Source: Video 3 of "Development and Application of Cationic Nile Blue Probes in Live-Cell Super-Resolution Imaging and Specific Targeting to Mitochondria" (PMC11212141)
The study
The authors make near-infrared, positively charged Nile blue dyes, test them as mitochondrial stains in cultured cells, and examine their use in single-molecule localization microscopy (SMLM), where an image is built from the positions of many blinking dye molecules. They also use the dyes to carry taxane drugs.

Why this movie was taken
It applies the dye CNB-Cl, which carries a thiol-reactive chloromethyl group to anchor it inside mitochondria, to live-cell SMLM in a line other than U-2 OS. From the file order and text the cells are COS-7; no label in the frames confirms this. Single greyscale panel; white is the CNB-Cl signal, marking mitochondria. No drug treatment is mentioned. In the U-2 OS experiments, cells had 100–250 nM dye, were washed and imaged in DMEM without added thiols or oxygen scavengers, and each image was reconstructed from 1000 camera frames at 100 frames/s; whether this movie used the same settings is not stated. 53 frames, no clock; frame interval unknown. Scale bar 5 µm.

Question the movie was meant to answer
Can mitochondria be followed over time in these live cells with this dye, and what happens to their shape, position and signal?

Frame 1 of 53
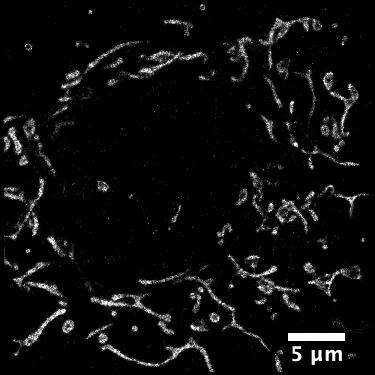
Mitochondria in what are probably COS-7 cells form a perinuclear network that is normally remodelled all the time. Kinesin and dynein carry them along microtubules, mitofusins and OPA1 fuse them, and DRP1 pinches them apart. CNB-Cl is a cation, so the negative potential across the inner membrane should draw it in. Its chloromethyl group then bonds to thiols and keeps it there, which makes the signal a record of where dye accumulated more than a live voltmeter. The movie tests whether this labelling allows mitochondria to be followed over time, and whether they tolerate dye and illumination.

At the start the network is well labelled but only partly connected. Mitochondria surround a largely unlabelled area about 16–18 µm across, probably the nucleus, with a few lying over or under it. Long tubules and three-way junctions, the usual products of fusion and branching, persist along the lower edge and right side. Among them lie short rods, dots and rings up to about 1 µm wide. The rim-rich staining of the rings fits dye at the inner membrane of rounded, possibly swollen mitochondria, though some may be true doughnuts. Such mixtures occur in healthy cells and under mild stress, so one frame cannot tell which applies.

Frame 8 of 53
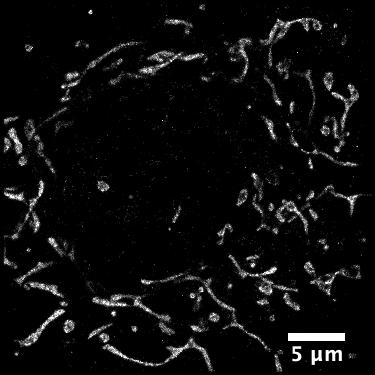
The mitochondria mostly hold their places over these seven frames, with local remodelling at their tips. Near the upper left of the presumed nucleus, a short rod becomes a thin tubule stretching roughly 1 µm toward a neighbouring mitochondrion. A motor pulling its tip along a microtubule, or a brief tether to the ER, could draw out such a tubule. The two organelles now lie nearly end to end, but proximity does not show fusion. At the lower left, the forked end of a thick rod shortens, leaving a dot apart from it. This may be retraction or fission, though a thin link with too few localizations could look the same.

The long tubules and their junctions persist, and most larger rings keep their size, so there is no sign yet of general fragmentation or progressive swelling. Labelling is slightly sparser in places but still outlines the same organelles, so dye loss has not prevented tracking.

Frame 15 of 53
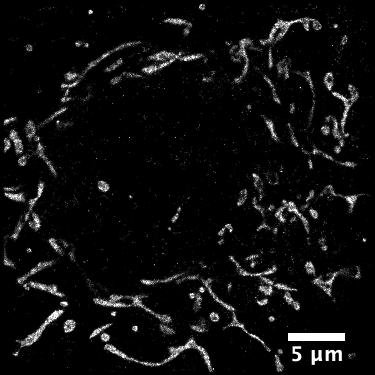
The mitochondria are remodelling their outlines locally while the network stays in place. Below and right of the presumed nucleus, a short, thick rod gains a waist about midway through the interval and keeps it, ending as two touching lobes. Such a waist could be an early DRP1 constriction, often set up in other cells where ER tubules wrap the organelle, but the lobes have not separated and many waists relax without dividing. Just above and to its left, a ring about 1 µm wide loses its clear centre and becomes a compact, filled body. It has probably tilted, moved in depth or contracted; this is not the expansion that progressive swelling would give.

Other round mitochondria keep their size, and the long tubules and three-way junctions persist, so neither general fragmentation nor collapse has begun. Labelling has not obviously declined further, so enough CNB-Cl remains to follow individual organelles, though single gaps in thin tubules may still reflect too few localizations.

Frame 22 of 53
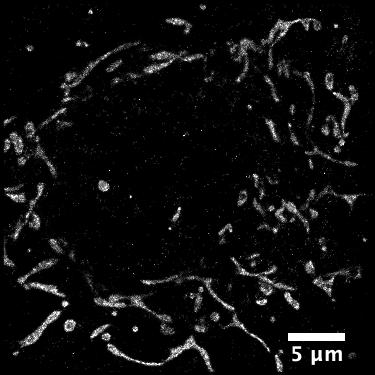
The mitochondria are losing some of their thinnest links while their thicker bodies keep their places. At the right, a long branched tubule parts from its left arm: the thin bridge next to the three-way junction fails after mid-interval, leaving a short stub on one side and a blunt rod on the other. The pieces on both sides stay well labelled while the gap is nearly empty, so separation is likelier here than a chance lack of localizations. Fission or a drawn-out neck that snapped would both fit.

In the cluster right of the presumed nucleus, a tubule's fine tail, at most about 1 µm long, is gone by mid-interval and its end stays blunt. Beside it, a small three-armed mitochondrion becomes a short bar and loses its faint link to the tubule above. Retraction, as motor pull or ER tethering lets go, would explain both, although movement out of focus could also hide such links. The fine arched tubule at the upper right grows fainter along its middle but can still be traced.

The two-lobed rod smooths back into a single body, so its waist probably relaxed without division. Most long tubules and junctions persist, and rounded mitochondria have not enlarged, so neither general fragmentation nor progressive swelling is evident.

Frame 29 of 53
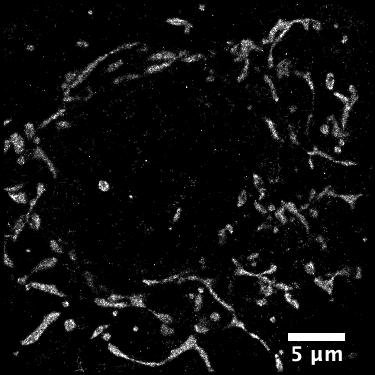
Some mitochondria are gathering their contents into thicker lobes while the stretches between them thin. Below and left of the presumed nucleus, the tubule leaving a branched mitochondrion narrows gradually to a faint thread, while the bodies at its two ends become blunter and fuller. Nearby, a rod's tapered outer part thins to a narrow neck, leaving a teardrop-shaped body and a small knob. This resembles early pearling, in which membrane tension, osmotic change or calcium entry makes a tubule unstable; DRP1 constriction or pulling could also thin it. Both links remain faintly traceable, so division is not shown, and sparse localizations may exaggerate the thinning.

The same shift reaches larger mitochondria. The long arc at the upper left fills along its lower half while its far half stays slender, the big rod at the lower left continues to shorten, from about 5.3 to 4.8 µm, and the long lower tubule begins to neck just beyond its three-way junction.

A ring slightly smaller than the teardrop loses its clear centre without enlarging, again arguing against progressive swelling of the rounded bodies. Most long tubules and junctions can still be followed end to end.

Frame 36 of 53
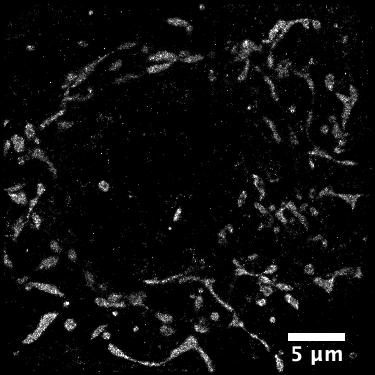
Thin bridges between mitochondria are failing while the thicker bodies stay put, so the thinning seen earlier now looks more like separation. At the lower left, the thread from the branched mitochondrion fades to a short stub and its partner ends as a blunt oval. The nearby teardrop also rounds up without a visible neck. Right of the presumed nucleus, a curved connection breaks into dots about midway and stays broken. At the upper left, the middle of the long arc thins almost to nothing between a filling lower body and its far end. Pearling completed by DRP1 would fit, but sparse localizations could hide intact threads.

Extension may continue too: at the upper right, a rod gains a faint tail of about 1 µm toward the mitochondrion above, perhaps pulled by a motor, though it is dim enough to be another organelle drifting into focus. Over or under the presumed nucleus, a short rod brightens while the round body and the smallest dot dim, so these changes are individual and do not point to one focus shift that would explain the lost bridges.

The rounded bodies do not enlarge and most of the long tubules can still be traced, so fragmentation is increasing locally rather than throughout the network.

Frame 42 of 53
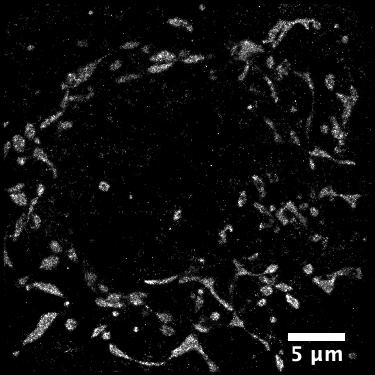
The mitochondria keep exchanging thin tubules for blunt bodies, but extension continues alongside the losses. At the upper left, the long arc comes apart: its lower half is now a thick body with a fading tail, and its far end has become a separate oval. At the upper right, the looped mitochondrion's descending arm likewise shortens and leaves a separate oval. Along the bottom, the curved tubule narrows near both of its ends, between fuller bodies. Together these look like pearling that ends in separation. Fission or retraction could complete it, and sparse localizations may still hide links.

Below and right of the presumed nucleus, the branched mitochondrion above the long lower tubule sends a faint process about 2 µm down toward that tubule; it is barely visible at first, then persists. A motor or ER tether could be drawing it out, though a faint streak already lay along its path, so a focus change may help reveal it. The tail of the rod at the upper right stays too diffuse to confirm as a lasting extension.

The fine arched tubule at the upper right regains a weak thread across its faded middle, making permanent division there unlikely. Rounded bodies have not obviously enlarged, so remodelling remains local and CNB-Cl still supports tracking.

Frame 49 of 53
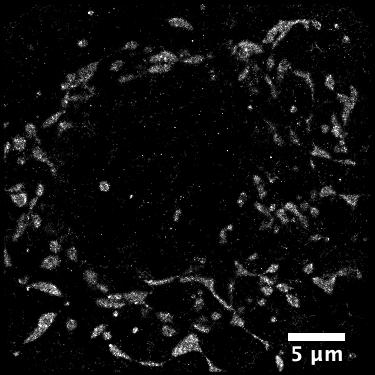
The larger mitochondria are now pearling more clearly, drawing material into full bodies while their arms thin to threads. At the bottom, the three-cornered mitochondrion becomes plumper, widening from about 1.3 to 1.45 µm, as its lower arm, continuous at first, narrows to a dotted neck ending in a small splayed foot. The curved tubule on its left also parts into a blunt end body and a slender middle piece, joined by little more than scattered dots. The big rod at the lower left likewise fills at its upper end and tapers at the other. Raised membrane tension, from osmotic change or calcium entry, could drive this; calcium entry has been reported to cause pearling within seconds without the usual fission machinery (PMC13627768). Light or dye stress could be the trigger, but no untreated control is shown.

At the right edge, two tubules lose signal in their narrow middles, which could be fission or undersampling. The fine arched tubule nearby shows a gap again; because it recovered before, division is doubtful. Below the nuclear area, two neighbouring bodies come to look continuous, though contact alone would look the same.

The process reaching toward the long lower tubule persists, but its base is faint. Labelling is sparser, yet individual organelles remain traceable, and the network has not collapsed.

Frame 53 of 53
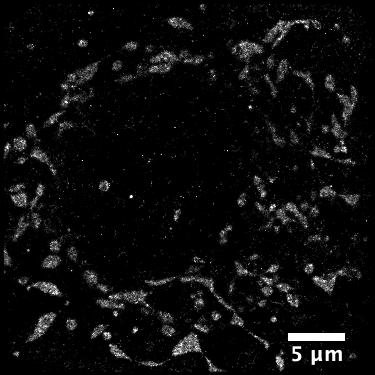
The mitochondria end the movie with pearled shapes that change little over these last frames, as fine arms weaken beside bodies that hold their places. At the bottom, the three-cornered mitochondrion keeps filling slightly, while its dotted lower neck and splayed foot look as they did at the start of the interval. The big rod at the lower left shortens a little more, to about 3.3 µm. Below and right of the presumed nucleus, the branched mitochondrion's side arm shortens gradually to a stub, and the lower part of its process toward the long tubule fades. Retraction or DRP1-driven fission could follow such thinning, but the labelling is too sparse to prove any cut.

CNB-Cl therefore allows individual mitochondria to be followed to the end. Thin bridges fade first, while larger bodies persist; the long lower tubule keeps its upper stretch, with its far arm linked only by a dotted neck. The network becomes locally blunter and less connected without collapsing. Light or dye stress may contribute: in fibroblasts with reduced fission, laser exposure of red mitochondrial dyes produced beaded mitochondria, although HeLa cells did not show this (PMC11853634). Without a control or a membrane-potential readout here, the cause and mitochondrial function remain unresolved.

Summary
Mitochondria in these cells, probably COS-7, form a network shaped by motors, fusion, fission and membrane tension. CNB-Cl, drawn in by membrane potential and anchored to thiols, should mark where dye accumulated rather than report current potential. At frame 1, long tubules, three-way junctions, rods and rings surround the presumed nucleus. Through frame 15, remodelling is local: tips extend or retract, and a waist forms that later relaxes. By about frame 20 a branched tubule at the right has lost its left arm, a gap that never closes. From about frame 25, tubules thin between filling bodies, resembling pearling. By frame 42, the upper-left arc is a thick body with a fading tail and a separate oval. By frame 49, the bottom junction is a plump triangle with a dotted lower neck, and the curved tubule beside it has parted into pieces. The lower-left rod shortens from nearly 6 µm at frame 8 to about 3.3 µm at frame 53 while broadening. Small rounded bodies keep their size or shrink slightly, but a sphere cannot swell without more membrane, so they do not exclude water uptake elsewhere. Fission, retraction and lost localizations cannot be fully separated.

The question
The movie answers the question partly. Tracking is clearly possible: the round body over or under the presumed nucleus, the lower-left rod and the bottom three-cornered mitochondrion can be followed from frame 1 to 53. Most organelles hold their positions, with short extensions and retractions. Their shapes change from slender tubules towards thicker, blunter bodies, most evidently between frames 25 and 49. Thin bridges fade first, so connections are less reliable late: the upper-right arched tubule faded, regained a thread and gapped again, whereas several other gaps lasted. Without a clock, rates are unknown, and neighbouring images appear to share raw data over about eight frames, so abrupt events look gradual. Without an untreated or low-light control, normal remodelling cannot be distinguished from dye or light stress. In the paper's U-2 OS movie a rod likewise thins in the middle and fills at its ends, so the behaviour is not confined to this cell, but that movie is no unstressed control either.

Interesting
1. Three-way junctions become thick triangles, most strongly at the bottom, where the body widens from about 0.9 to 1.6 µm (frames 1 and 53), and less at the right. Meanwhile the lower-left rod keeps nearly the same projected area from frame 8 to 42 as it shortens; if its cross-section is round, its volume rises by roughly half. Modest osmotic swelling or calcium entry raising membrane tension could therefore drive the pearling. The shape change is clear; the cause is uncertain. Three-dimensional imaging of a matrix protein could measure volume, with varied osmolarity, calcium or DRP1 activity testing the cause.

2. Some rings lose their clear centres, such as the one beside the lower-left rod (frame 1 against 29), while the round body over or under the nucleus keeps its rim. Dye might move from inner membrane to matrix, cristae might rearrange, or a shrinking ring may no longer be resolved. I am confident only that the change is not general. Inner-membrane and matrix markers, followed by electron microscopy, would test it.

3. Larger bodies barely travel while their ends remodel. They may be tethered, transport may be reduced, or the movie may be short. Stationarity is clear; impaired transport is speculative. Timed imaging with microtubule and ER markers, comparing dye and light doses, would help.

